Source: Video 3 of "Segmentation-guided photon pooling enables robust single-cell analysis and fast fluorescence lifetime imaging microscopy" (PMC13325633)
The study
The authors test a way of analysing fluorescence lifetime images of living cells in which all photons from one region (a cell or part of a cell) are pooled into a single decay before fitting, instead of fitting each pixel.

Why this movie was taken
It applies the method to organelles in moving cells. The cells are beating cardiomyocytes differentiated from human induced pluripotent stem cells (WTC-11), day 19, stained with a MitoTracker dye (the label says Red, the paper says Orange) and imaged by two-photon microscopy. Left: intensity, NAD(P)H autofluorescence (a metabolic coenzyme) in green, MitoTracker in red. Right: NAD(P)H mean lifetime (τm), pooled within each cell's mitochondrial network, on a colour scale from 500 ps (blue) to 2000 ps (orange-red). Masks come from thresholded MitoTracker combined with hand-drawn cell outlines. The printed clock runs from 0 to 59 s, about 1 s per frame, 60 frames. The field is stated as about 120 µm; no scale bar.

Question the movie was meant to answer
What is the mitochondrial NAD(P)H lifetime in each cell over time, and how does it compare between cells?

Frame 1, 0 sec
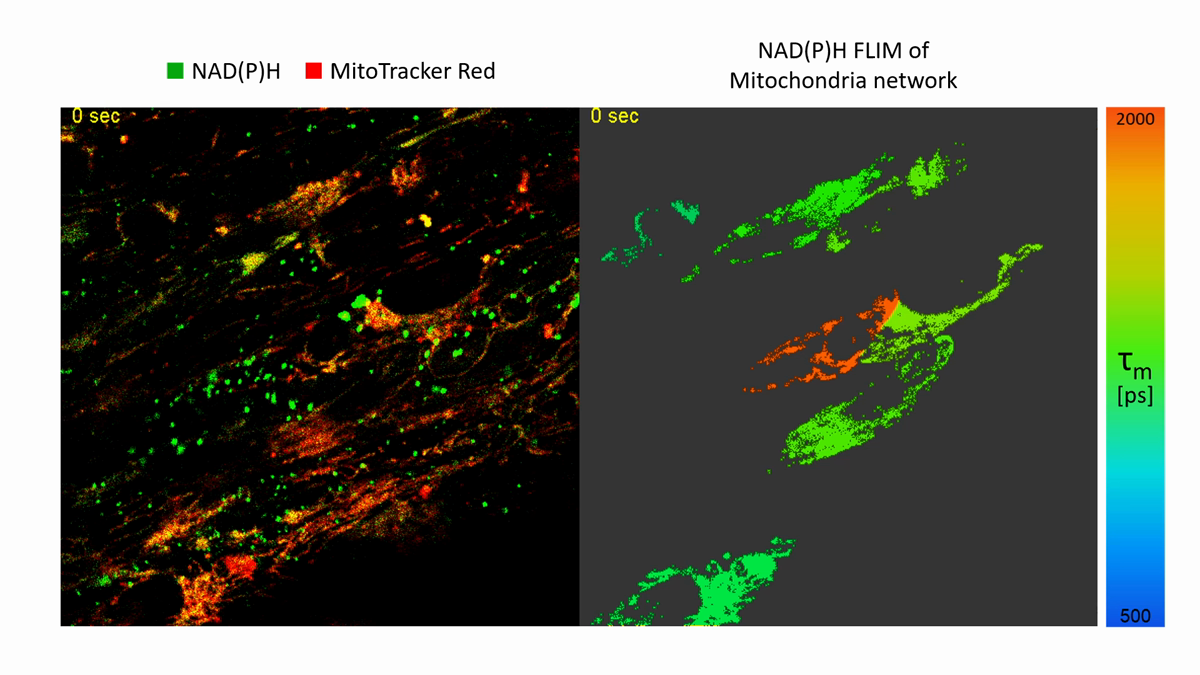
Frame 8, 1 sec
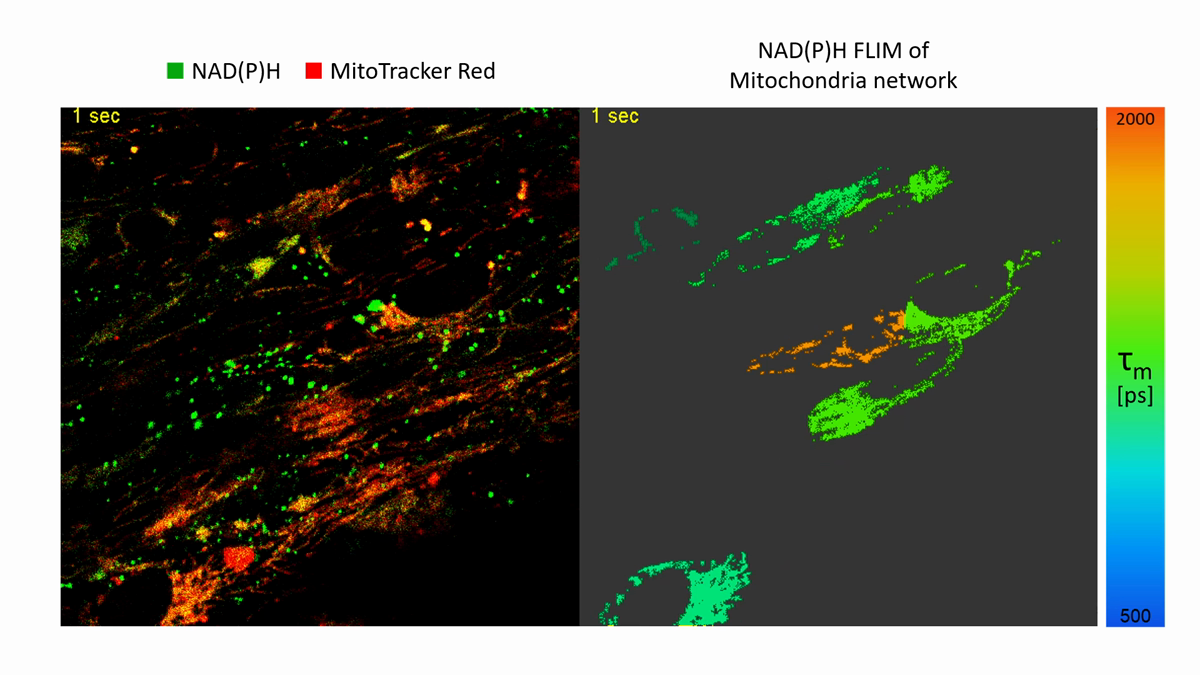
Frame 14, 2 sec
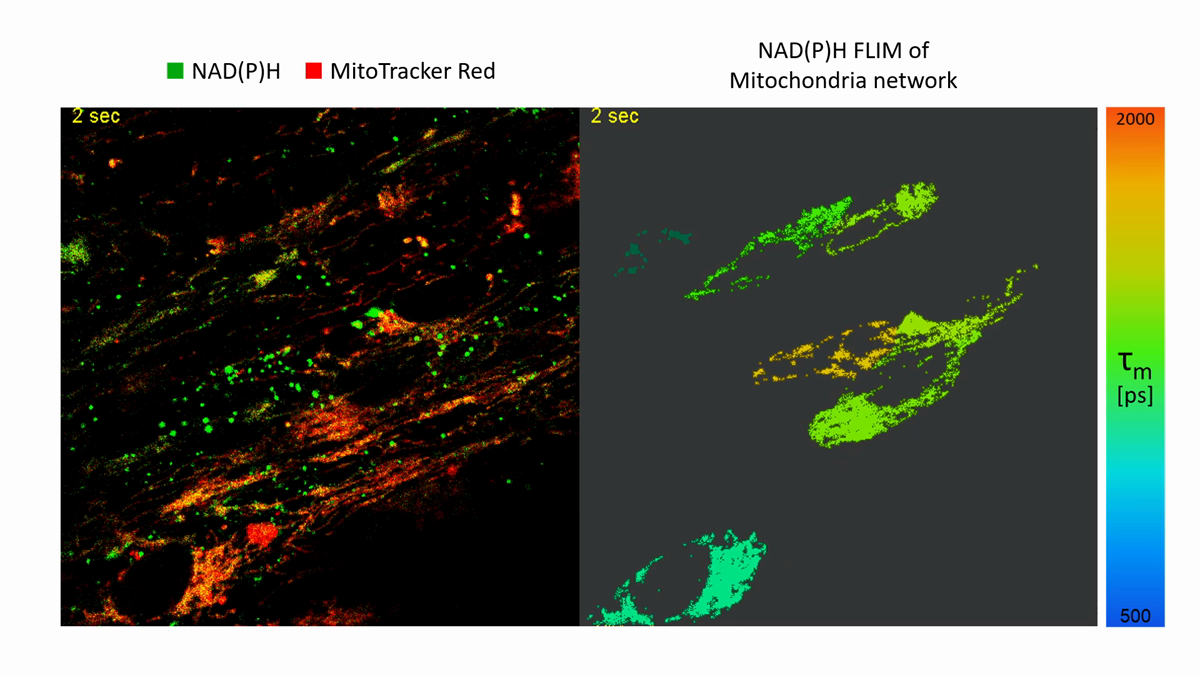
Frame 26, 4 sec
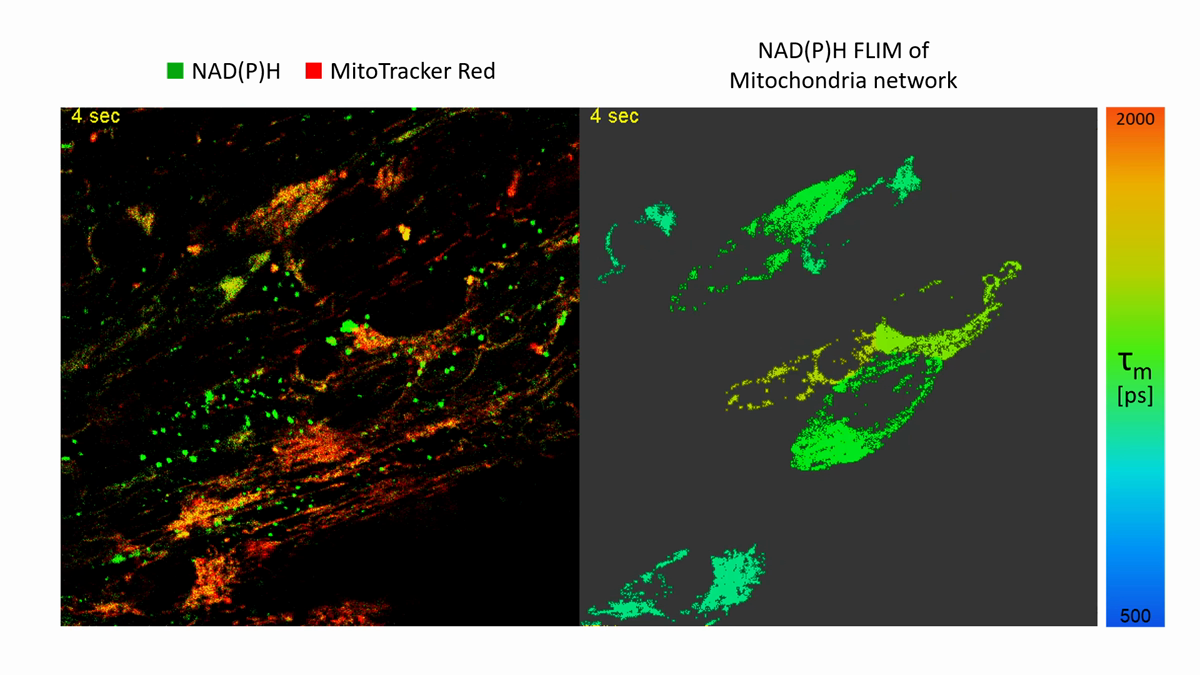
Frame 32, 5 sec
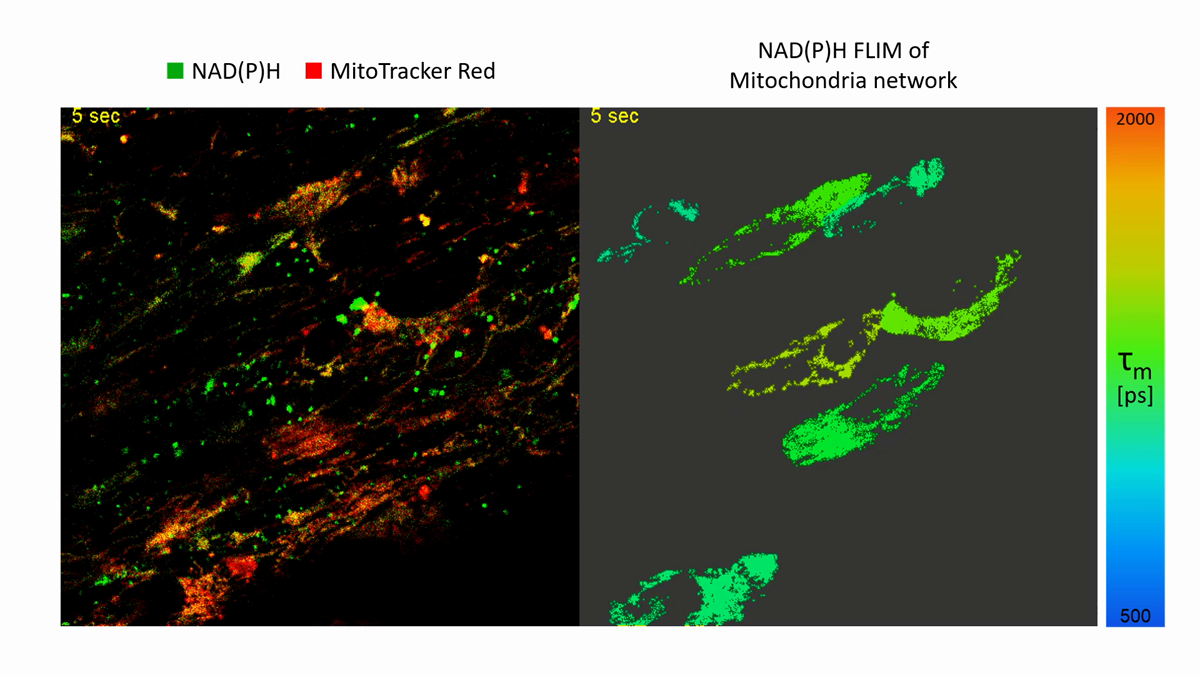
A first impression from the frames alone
One cell keeps its NAD(P)H-channel signal while its pooled lifetime shortens, as expected if free NADH accumulated. Seen: nearly every other network fades, but this cluster stays bright in all beat positions and shifts from mostly MitoTracker to a more mixed signal. Earlier notes measured about 95% NAD(P)H-channel and 60% MitoTracker retention, with lifetime falling from about 1330 ps to about 1100 ps and becoming steadier. Established: free NADH has a shorter lifetime than most enzyme-bound NADH, and respiratory-chain inhibition raises NADH. Inference: bleaching may be offset by newly accumulated free NADH, for example if illuminated MitoTracker impairs respiration in the mitochondria holding most dye. That would join retained intensity, shorter lifetime and dye load in one cause, where the summary lists them as separate puzzles. Alternatives are MitoTracker bleed-through or a short-lived photoproduct in the NAD(P)H channel, thicker mitochondrial packing, or slow focus drift toward this cluster.

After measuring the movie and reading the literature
One heart cell's signal holds while lifetime shortens
In 1 of 7 mitochondrial regions in one movie, a dense cluster keeps or slightly gains NAD(P)H-channel brightness over a minute while its surroundings fade and the region's pooled lifetime shortens; a growing share of light from that cluster explains only part of the shortening, and the cause of the rest, including free NADH building up, is untested.

First, what could not be tested: nothing here gives photon decays for the cluster alone, free and bound fractions, dye-free cells, inhibitors or focus depth. The cause therefore remains open.

The observation is real, in 1 of 7 mitochondrial regions of one movie. I tracked the dense cluster through each beat and compared matched positions with one fixed mask. Green, NAD(P)H-channel signal is kept or rises in four of five positions and is one display unit lower in the fifth, while MitoTracker falls by a fifth to a third. With position modelled, retention over 59 s is 1.18 for green and 0.67 for red. The cell's pooled lifetime shortens from about 1230 to 1109 ps and steadies. The other three perinuclear clusters lose at least half their green signal. Lifetime shortens in only two of seven regions and lengthens in five. Even in the lower cell, green summed over its whole mask falls to 0.77, so retention belongs to the cluster only.

The lifetime belongs to the whole mask, which is redrawn by thresholding a fading dye. As the rest fades, the cluster's share of green rises from 0.45 to 0.61. Lifetime follows that share from image to image after slow trends are removed (rho about -0.3 to -0.4). Mixture therefore contributes. It is not the whole cause: at equal share, early images remain 73-147 ps longer than late ones, and the early fall happens while the share is flat. My estimate is that mixture gives a fifth to a half of the shortening.

Free NADH has the right signs but fails the checks available. Shortening mostly precedes brightening, their fluctuations are unrelated, and initial dye brightness does not predict lifetime change across the seven regions (rho 0.11). Dye brightness does lean toward better green retention (rho 0.68, p=0.09), in the reader's favour but not significant. Shortening is also not unique to free NADH. Dye leakage is not excluded, though green rises as red falls and a dye-rich blob grows no blue product. Overlap with the neighbour and a small low-count bias may add. Focus drift is only weakly suggested.

All six figures and the supplement lack cardiomyocytes, and the text mentions only beat-phase changes and cell differences. The nearest paper reports laser exposure lengthening mitochondrial NAD(P)H lifetime, the direction of the other five regions. What is left as new is one contrary cell, unreplicated; the other two movies cannot test it.

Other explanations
1. Free NADH accumulates, e.g. from dye-sensitised respiratory block (about 20%; seen in at most 1 of 7 regions). Against: most of the shortening comes by images 20-30 while corrected green is up only 2-8%, and green peaks at 30-40; detrended lifetime versus corrected green 0.08, p=0.54. Over 7 regions, early dye brightness does not predict lifetime change (rho 0.11, p=0.82), and the bottom region, with most dye, lengthens. For: right signs; dye brightness versus green retention has rho 0.68, p=0.09, and green retention versus lifetime change -0.57, p=0.18 (N=7, neither significant; display clipping or thickness would give the same). Shortening is not unique to free NADH. Free fraction untested.
2. Changing MitoTracker light in the NAD(P)H channel, or its photoproduct (about 15%). For: one 750 nm beam excites both; green/red is 0.20 in a dye-rich blob and 0.29 in the cluster, so leakage or display crosstalk may be sizeable. Against: green rises as red falls; the blob's ratio is 0.20->0.19, so no product grows there. Dye-only lifetime control untested. Subtracting 0.20 x red makes the residual rise threefold, but the factor includes codec colour leakage.
3. Fit bias from few photons or offset (about 15%). For: mean green in the mask falls 27->17, lower-cell lifetime correlates with it at +0.50, and Fig. 2 shows pooled fits biased short at low counts. Against: for large regions that bias changes only by a few percent over tenfold counts; detrended effect -0.07, p=0.59; scatter shrinks. The 5 lengthening regions go opposite to Fig. 2's bias.
4. Early overlap with the long-lifetime mid-left neighbour, which also shortens, 1551->1398 ps (about 10%). It could explain the early fall; untested without raw masks.

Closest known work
Nearest: PMC9279287 (opened in passages). Two-photon 740 nm exposure in HeLa mitochondria raises bound NAD(P)H fraction and lengthens mean lifetime with laser power. Same: laser-linked mitochondrial NAD(P)H lifetime change. Differs: opposite direction to this cell (same direction as 5 of 7 regions here), no second-scale trace or beating cells in the passages read. Left as new: only that 1 of 7 regions shortens while its cluster keeps its signal.
PMC9146742 (passages): laser plus TMRM depolarises heart mitochondria; no NADH lifetime.
PMC12519055 (passages): bound NAD(P)H species can be longer- or shorter-lived than free.
PMC13769086 (passages): fluorescent proteins leak short-lived blue light into the NAD(P)H channel; proteins, not MitoTracker.
PMC8236706 (passages): NADH FLIM of mitochondrial dysfunction in neurons; no matching effect in passages read.
Complex I inhibition by MitoTracker Orange is recalled only; a search did not retrieve it.

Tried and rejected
Codec or repeated frames: hue is nearly uniform within the cluster (quartile spread 2-18 ps). Saturation: low (16). Global display rescale: blob and other clusters fade while this one holds (17). Beat phase as the source: lifetime falls in 5 of 5 matched positions (16). Growing mask area as the direct cause: detrended area versus lifetime is +0.36, wrong sign (15). General exposure effect: undyed control neutrophils stay flat, 902->912 ps, intensity 29->31 over 2 min (28). Composition as the whole cause: rejected by equal-share images (39). A 'yellow punctum brightens' sign of focus drift was discarded because the tracker jumped objects and the direct peak did not rise (22).

